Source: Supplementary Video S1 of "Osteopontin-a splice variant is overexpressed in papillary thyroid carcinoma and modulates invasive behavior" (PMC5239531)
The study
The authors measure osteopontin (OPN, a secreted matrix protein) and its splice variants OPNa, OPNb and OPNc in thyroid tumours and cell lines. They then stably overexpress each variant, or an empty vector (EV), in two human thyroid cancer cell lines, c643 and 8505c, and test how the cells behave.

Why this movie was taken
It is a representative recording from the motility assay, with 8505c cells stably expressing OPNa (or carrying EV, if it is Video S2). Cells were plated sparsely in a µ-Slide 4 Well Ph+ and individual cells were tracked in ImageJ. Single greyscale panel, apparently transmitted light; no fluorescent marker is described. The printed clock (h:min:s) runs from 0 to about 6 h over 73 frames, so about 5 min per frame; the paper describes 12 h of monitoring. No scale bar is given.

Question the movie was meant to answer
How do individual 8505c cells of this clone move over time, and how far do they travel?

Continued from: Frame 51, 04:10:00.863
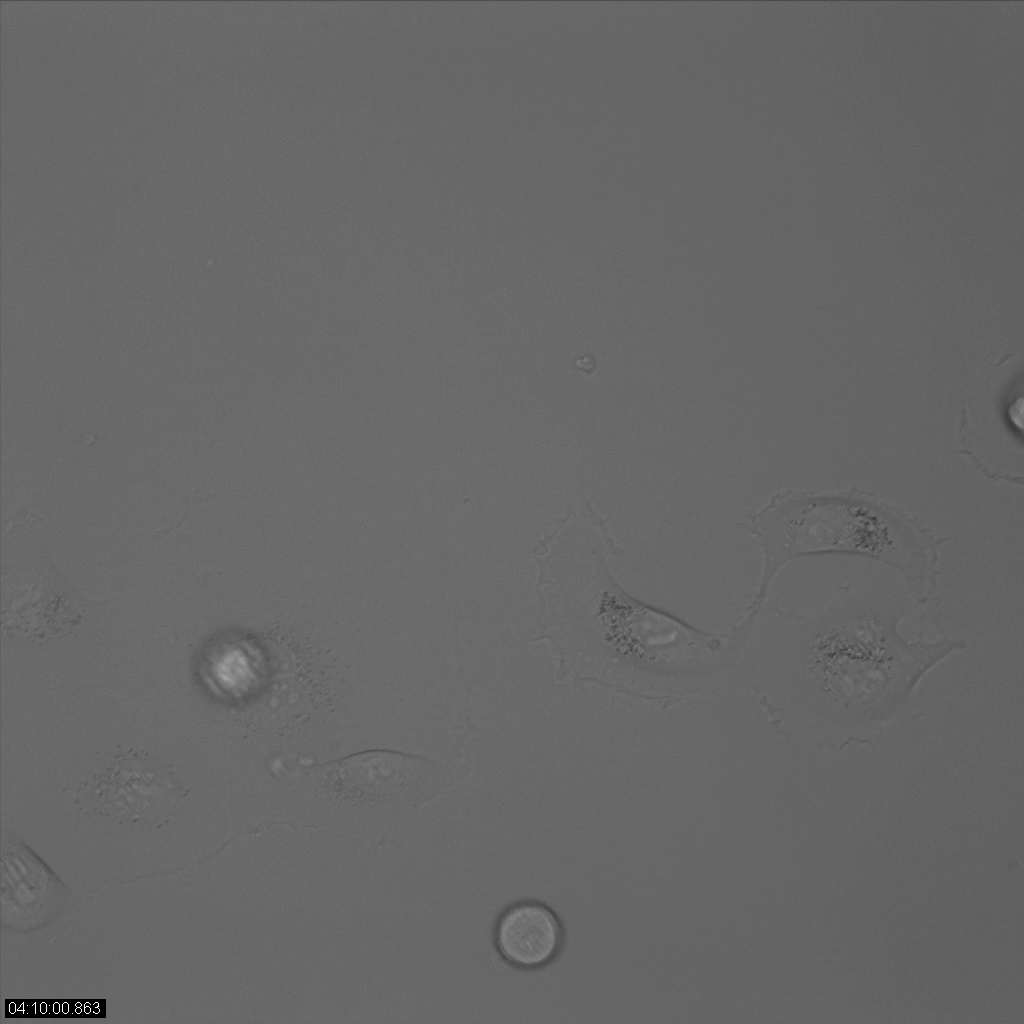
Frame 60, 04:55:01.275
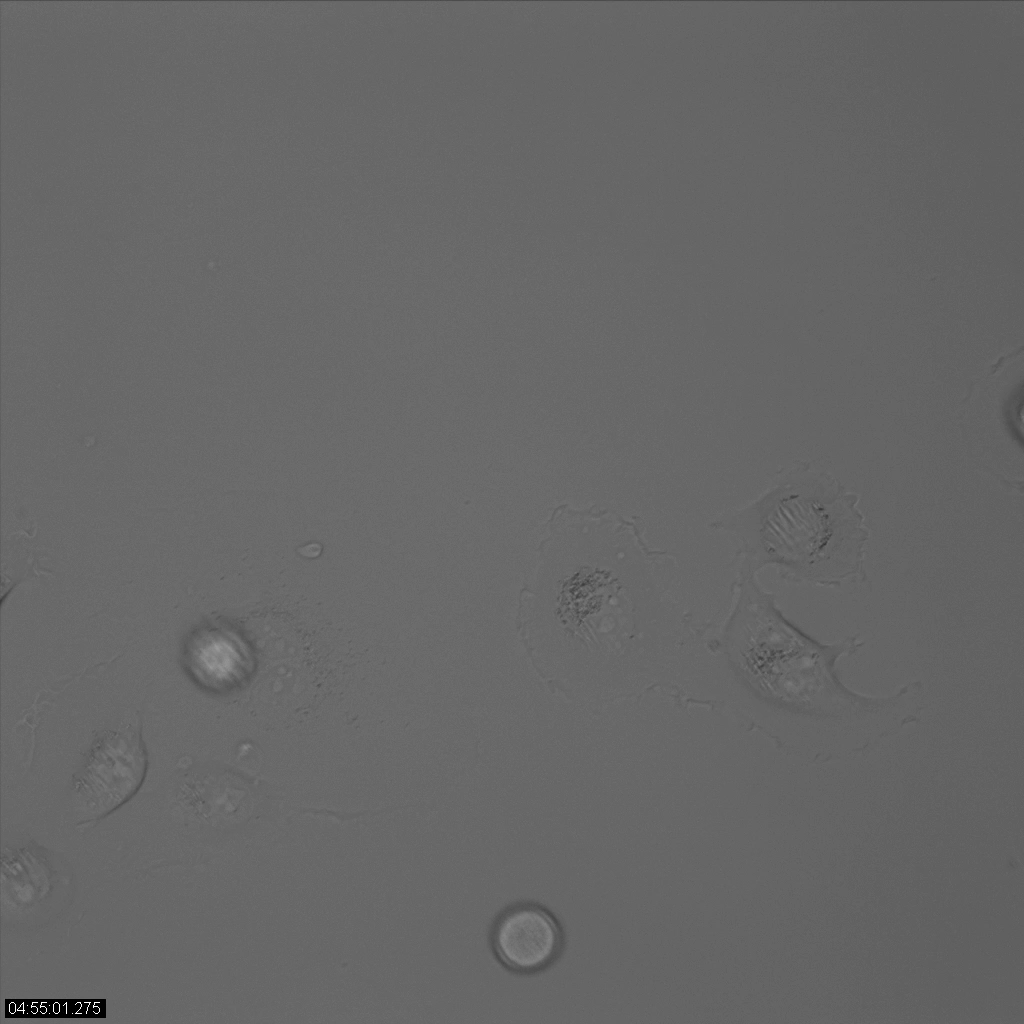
The tether between the stretched central pair gives way, and both cells relax. The strand is thin and taut at 04:40; by 04:45 it has come off the partner, leaving a short remnant beside the other two cells that is nearly gone by 04:50. The partner, already shortening, loses its taut edge and spreads nearly evenly around central granules, as expected when the pull on an attached rear is released, while the middle cell shortens and ruffles outward. Both seem to have lost front-to-rear polarity. Meanwhile the neighbour narrows by about 20 minutes and shifts toward the partner, ruffling along its lower margin and leaving a long, concave far edge; an upper process of it touches the middle cell.

At the left, the teardrop cell travels toward the border, fastest around 20–30 minutes, when its rear sharpens, consistent with myosin-driven retraction. It carries one of the small round bodies at its pole, while the outer one slides over its upper edge and is being left behind. The flat cell ahead narrows with a bowed, taut rear.

The bottom cell has now stayed round for about an hour without dividing; mitosis remains possible, as does detachment or stress.

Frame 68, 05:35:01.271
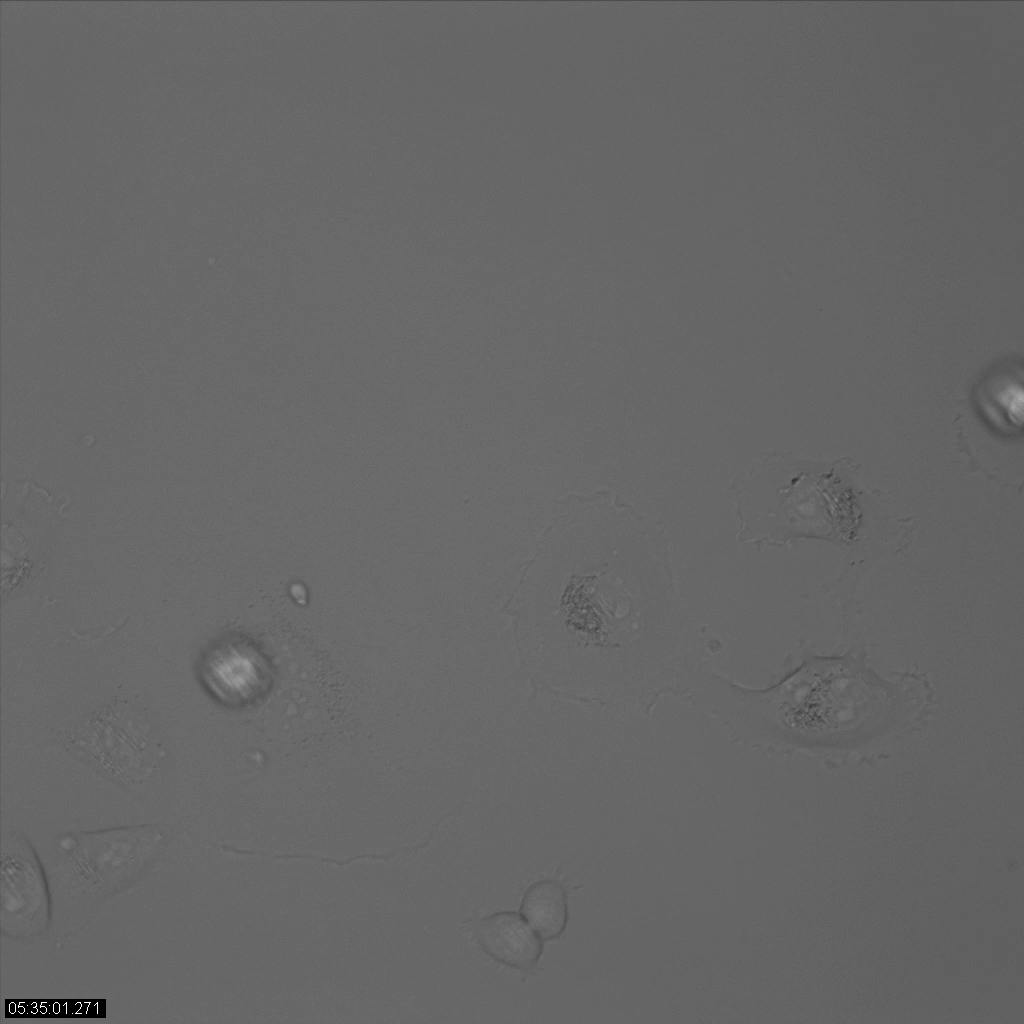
The bottom cell divides, settling its state: its long rounding was mitosis, not detachment or stress. After about 85 minutes as a sphere, it elongates at 05:20, fitting anaphase, and by 05:25 a cleavage furrow has split it into two daughters with lumpy, probably blebbing surfaces, presumably by actomyosin ring constriction. By 05:30 the daughters are smooth and round, and by 05:35 they flatten with spiky margins, as cortical tension falls and adhesion returns. They still touch; final abscission cannot be judged.

The right-hand neighbour's process toward the middle cell stretches at 05:00, is a faint thread at 05:05 and is gone by 05:10. The neighbour then draws into a spindle and moves away behind its ruffled far lamella, tail toward the partner, before widening again. The middle cell drifts the other way, its granules gathering on one side, and respreads. From that granule-rich side it extends a new, faint process that reaches down to the neighbour by about 05:30–05:35, so the two cells probably make contact again at a different site. The partner stays broad and nearly stationary.

At the left, the teardrop cell advances into the gap beside the border cell, whose facing edge tightens, while the flat cell ahead relaxes. The persistent round cell remains undivided, making ordinary mitosis very unlikely.

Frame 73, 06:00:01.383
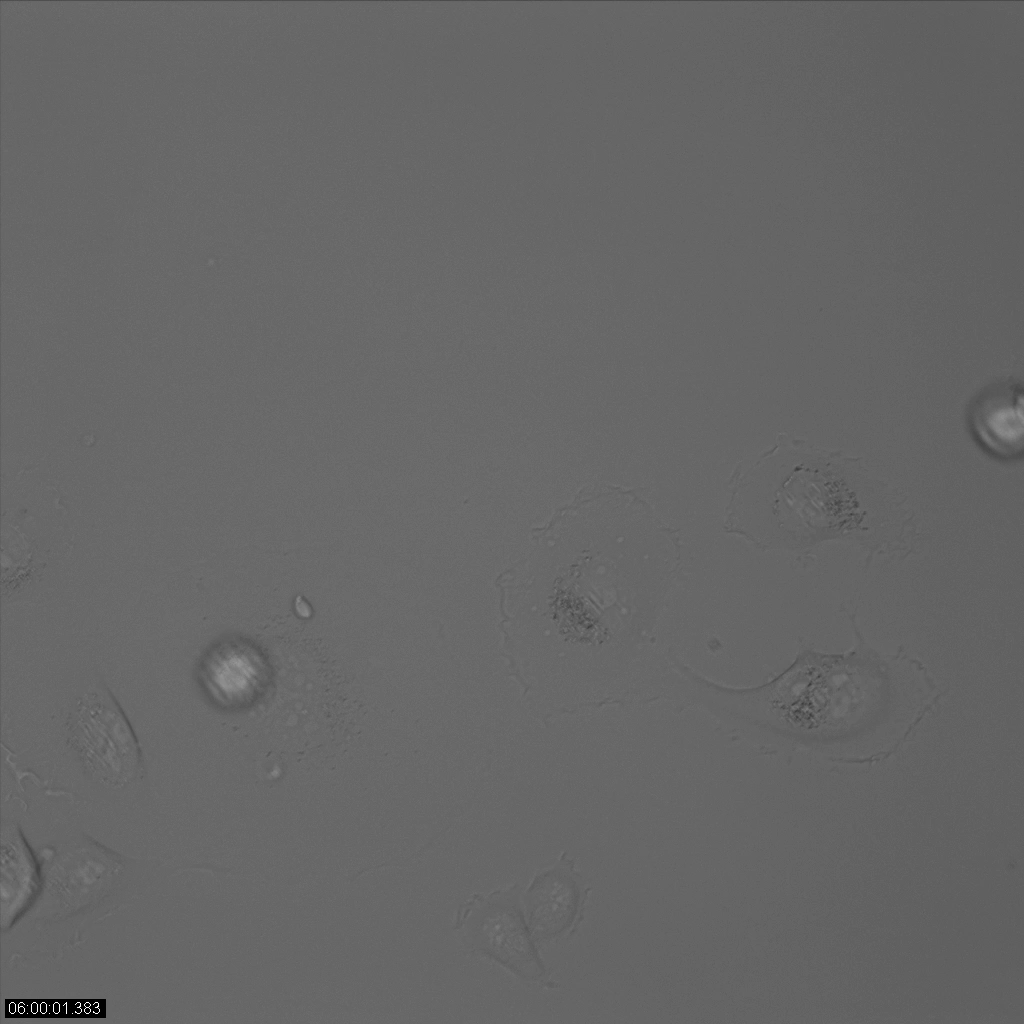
The two daughters of the bottom cell are re-entering interphase shape: they lose mitotic rounding over about 20 minutes, flatten and put out small ruffled lamellae. Many small bright bodies appear in their centres, perhaps nucleoli re-forming in new nuclei. They stay together along a narrow, straightening interface, one with a pointed lower end, so separation and renewed migration have yet to begin. Returning integrin adhesion and Rac-driven protrusion probably drive this respreading.

The new process from the middle cell has linked it to the right-hand neighbour again after the break at 05:10. As the two cells hold apart, this link narrows to a strand by 05:45, is thin and taut by 05:55, and is reduced to a short spike on the neighbour by 06:00, as expected if a tethered contact fails under tension. The neighbour's outer lamella broadens, but its tail still reaches toward the partner and it barely moves.

At the left, the teardrop cell presses against the border cell, while the flat cell ahead contracts abruptly into a spindle in the last five minutes. The persistent round cell has now gone six hours without dividing. Except for the teardrop cell's long run, motion here is mostly repeated repolarisation; this recording alone cannot show an OPNa effect.

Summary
These 8505c thyroid cancer cells crawl by extending thin lamellae, presumably actin-driven, and retracting taut rears, probably by myosin contraction. Contacts and loss of polarity repeatedly reset their direction.

The central pair rotated about its contact by most of a full turn until about 01:50. It then stretched into a chain with its right-hand neighbour (02:30–03:00), stalled there and was drawn out again by 04:10. The pair's tether came off one cell between 04:40 and 04:45, and that cell lost its taut edge and spread evenly. The neighbour repeatedly reversed; its link to the middle cell was gone by 05:10, a new one formed by about 05:35, and that one failed just before 06:00.

The bottom cell cycled between spreading and contraction, was spherical at about 03:55, entered apparent anaphase at 05:20, showed two daughters by 05:25 and was respreading by 05:35. The teardrop cell made little progress for over three hours, then crossed to the left border cell. A rough, round cell stayed beside a flat cell, neither spreading nor dividing.

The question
Partly answered. The cells move intermittently and very unevenly. From 01:50 to the end, the teardrop cell travelled farthest, about six and a half nuclear diameters net, mostly after 03:25 (compare 03:00, 04:55 and 06:00). The right-hand pair member moved about three, its neighbour about two and its partner a little over one. The bottom cell moved less than one before dividing. Turning makes paths longer than these net distances.

The companion recording, most likely the empty-vector clone if this one is OPNa, looks quieter: four isolated cells tracked there moved only about half a nuclear diameter net over the same period, at similar mitotic cell size. Cells in a corner cluster were more active and were not tracked. The direction fits the same group's later statement that OPNa raises motility in thyroid cancer lines (PMC6213506). One field per clone, an uncertain clone label and different cell contacts mean that the difference cannot be assigned to OPNa. No speed in micrometres can be given without a scale bar, and only six of the twelve described hours are shown.

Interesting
1. The pair kept one rotational direction for nearly two hours (00:00–01:50), possibly because each front followed the other's rear. Confidence in the rotation is high, in the mechanism low. Imaging a Rac activity sensor and blocking cell–cell adhesion or myosin would test it.

2. The bottom cell stayed round for about 85 minutes before anaphase, and its earlier contractions mimicked mitotic entry. A cell in the companion recording took about 25–30 minutes (00:20 to 00:50), so this division looks slow. Slow chromosome alignment in an aneuploid line, imaging stress or ordinary variation could explain it. The divisions are certain, but a delay is speculative from one cell each. H2B and tubulin reporters across many cells, with checkpoint inhibition, would test it. Mitotic cells should also be excluded from motility tracks.

3. The persistent round cell shifted about beside the flat cell for nearly six hours. It could be dying, arrested in mitosis or attempting cell-in-cell entry. Its association is clear, its state is not. A viability dye, H2B and membrane labels with confocal imaging would distinguish these.

